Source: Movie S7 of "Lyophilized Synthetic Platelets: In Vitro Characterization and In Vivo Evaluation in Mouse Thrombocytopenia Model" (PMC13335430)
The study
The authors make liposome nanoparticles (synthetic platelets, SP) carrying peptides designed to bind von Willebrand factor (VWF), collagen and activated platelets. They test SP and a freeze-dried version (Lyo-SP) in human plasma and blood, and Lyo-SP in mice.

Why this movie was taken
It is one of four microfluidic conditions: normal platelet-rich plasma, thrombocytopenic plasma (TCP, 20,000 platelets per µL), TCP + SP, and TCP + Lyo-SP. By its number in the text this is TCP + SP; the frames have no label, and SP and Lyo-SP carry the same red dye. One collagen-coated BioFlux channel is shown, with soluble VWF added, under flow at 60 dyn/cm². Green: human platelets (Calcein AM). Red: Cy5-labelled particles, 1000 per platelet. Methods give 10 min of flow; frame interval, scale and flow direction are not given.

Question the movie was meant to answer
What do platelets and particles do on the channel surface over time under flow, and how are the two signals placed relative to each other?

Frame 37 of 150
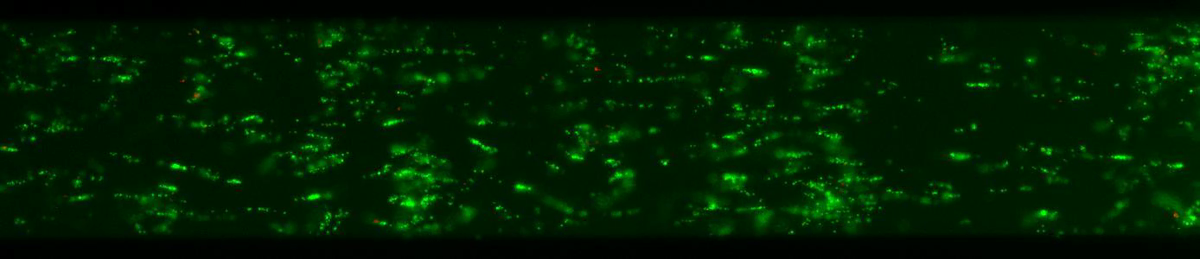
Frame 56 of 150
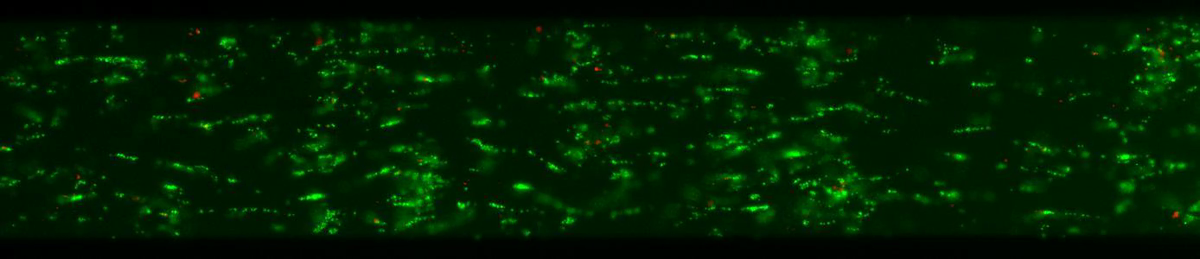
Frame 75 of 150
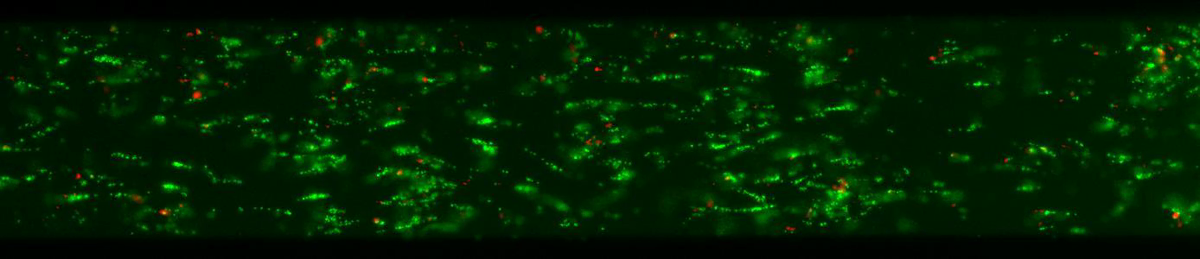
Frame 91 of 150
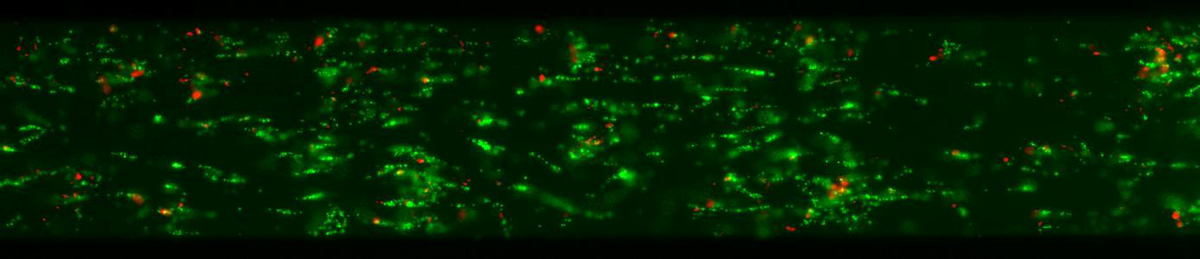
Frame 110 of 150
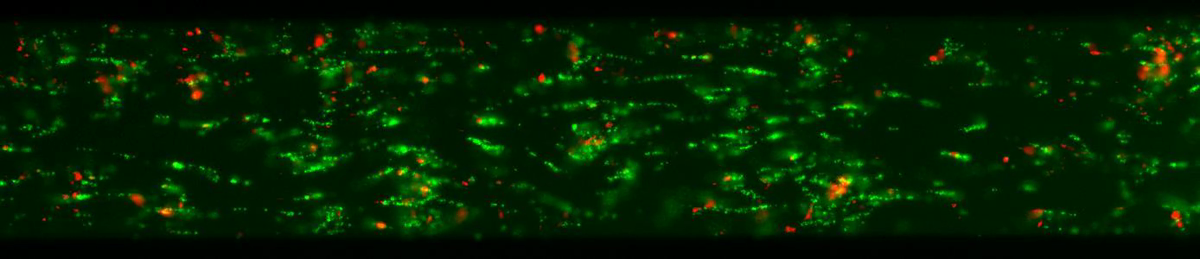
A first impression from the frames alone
Some captured particle sites stop growing while nearby sites keep enlarging. A Cy5 spot visible from about frame 27 brightens until roughly frames 65-75, then stays small and nearly constant to frame 150, with few platelets beside it. Over the same frames, Cy5 sites inside the platelet-rich cluster a short distance away enlarge and merge. Inference: captured particles alone may not recruit more particles efficiently; continued growth may need platelets, trapped VWF or a shielded pocket. The stable spot also argues against strong Cy5 bleaching there. This limits a simple self-seeding explanation for the accumulation.

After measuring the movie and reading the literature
Particle spot never stops growing; its brightness clips
A spot of synthetic platelets that seemed to stop growing kept brightening, slowly but steadily, to the end of the movie; its centre had reached the top of the picture's brightness scale, which hid the increase from the eye.

The first reader proposed that a lone Cy5 deposit stops growing because few platelets are near, while deposits in a platelet-rich cluster enlarge. The decisive tests with single-peptide particles, labelled VWF and unclipped raw images cannot be run from these files. The tests that can be run go against stopping.

The spot, at x 597, y 69, is real: the brightest particle site in frames 24-31, with few platelets beside it. It looks constant from about frame 75 because its brightest pixel reaches the top of the 8-bit scale. Its total Cy5 doubles over the same period, from 3705 at frames 61-69 to 7362 at 142-150. In pixels that never approach the ceiling, growth is not slower late than early (43.4 against 38.8 per frame), and the spot visibly widens. This is one of the refutations the reader listed in advance.

The same holds across the channel. At frames 75-150, 82 of 89 sites rise and none falls; in the platelet-poor third, 29 of 30 rise. In M8 these counts are 94 of 95 and 32 of 32. The paper's platelet-free movies M3 and M4 also show continued accumulation on collagen plus VWF. Platelets are therefore not needed for continued capture in the movies counted.

Two results favour a weaker form of the reader's idea. The spot is truly a slow grower: its ratio of 1.79 is fourth lowest of 89 and below 13 of 14 sites of similar initial Cy5, although clipping lowers that figure. And when sites are matched on initial Cy5, the platelet-rich one grows more in 18 of 24 pairs in M7 (1.65-fold) and 22 of 27 in M8 (1.44-fold). Against this, the association is absent in 44 little-clipped M7 sites and in block analysis, where platelet signal has zero or negative partial correlation with growth once existing Cy5 is counted. Crowded areas also bring new deposits into the measuring circle. I hold a modest association slightly more likely than not; its cause is untested, and a particle that carries a platelet-binding peptide would be expected to show it.

The argument against bleaching falls, since the steady brightness was clipping. Self-seeding is neither limited nor shown: sites fixed by unlabelled collagen or VWF would look the same.

The source paper shows endpoints, platelet coverage and bulk colocalization and does not discuss stalled sites. The nearest other paper opened, PMC6696590, shows platelet-free capture of VWF-directed particles without site growth. Verdict: spot confirmed, plateau an artefact of clipping, inference of arrest not supported.

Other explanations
1a. Continued growth NEEDS local platelets (first reader): 3%. Against: the spot itself, 29 of 30 low-platelet sites in M7, 32 of 32 in M8, and platelet-free accumulation in M3/M4.
1b. Platelet-rich sites gain FASTER: about 55%, as an association. For: pairs matched on initial Cy5, high- over low-green growth 1.65x in M7 (18 of 24 pairs) and 1.44x in M8 (22 of 27); fitted green term t 2.3 in M7 (88 sites), 3.1 in M8 (95), 2.5 in 76 little-clipped M8 sites; among 6 bright early M7 sites correlation of ratio with green 0.72. Against: t 0.2 in 44 little-clipped M7 sites; 12-px blocks give a partial correlation of growth with green given Cy5 of -0.03 in M7 and -0.16 in M8. Apertures in crowded areas also catch new neighbouring deposits, and platelets and particles share collagen/VWF sites, so cause is untested.
2. Real partial slowing of this spot: 5%. For: whole-spot slope falls 13%. Against: absent in never-clipped pixels.
3. Cy5 bleaching: cannot tell. The reader's argument against it rested on the clipped peak; the data show only that gain exceeds loss.
4. Growth is bleed-through or blur: 3%. Crosstalk subtracted, local background below 1.

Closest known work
PMC13335430 (source, passages opened) is nearest: particles bind collagen+VWF without platelets and bind activated platelets better; it has no per-site kinetics. PMC6696590 (opened): VWF-A1 nanoparticles adhere to collagen/collagen-VWF without platelets, governed by flow; different ligand, no site growth. PMC13453939 (passages opened): sheared VWF captures vesicles beside platelets; no stalled sites. PMC5814434 (passages opened): SynthoPlate with platelets in a pig wound, endpoint. Left as new: nothing for the stalled spot (artefact); only an unproven modest growth association with local platelets, expected from the particles' platelet-binding peptide.

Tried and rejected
My first version said platelet signal adds nothing beyond existing Cy5. Withdrawn: it rested on blocks, and matched pairs and M8 site fits go against it. Also withdrawn: that early brightness explains the spot's low ratio, since it is slow among brightness-matched sites. Drift and green crosstalk do not explain the result. Another spot visible at frame 27, (196,95), plainly enlarges. M3/M4 green is labelled VWF overlapping the red display, so green correlations there were not used. A check failed (syntax); rerun as a check. Not runnable here: single-peptide particles, labelled VWF with platelets, raw unclipped data, bleaching control.

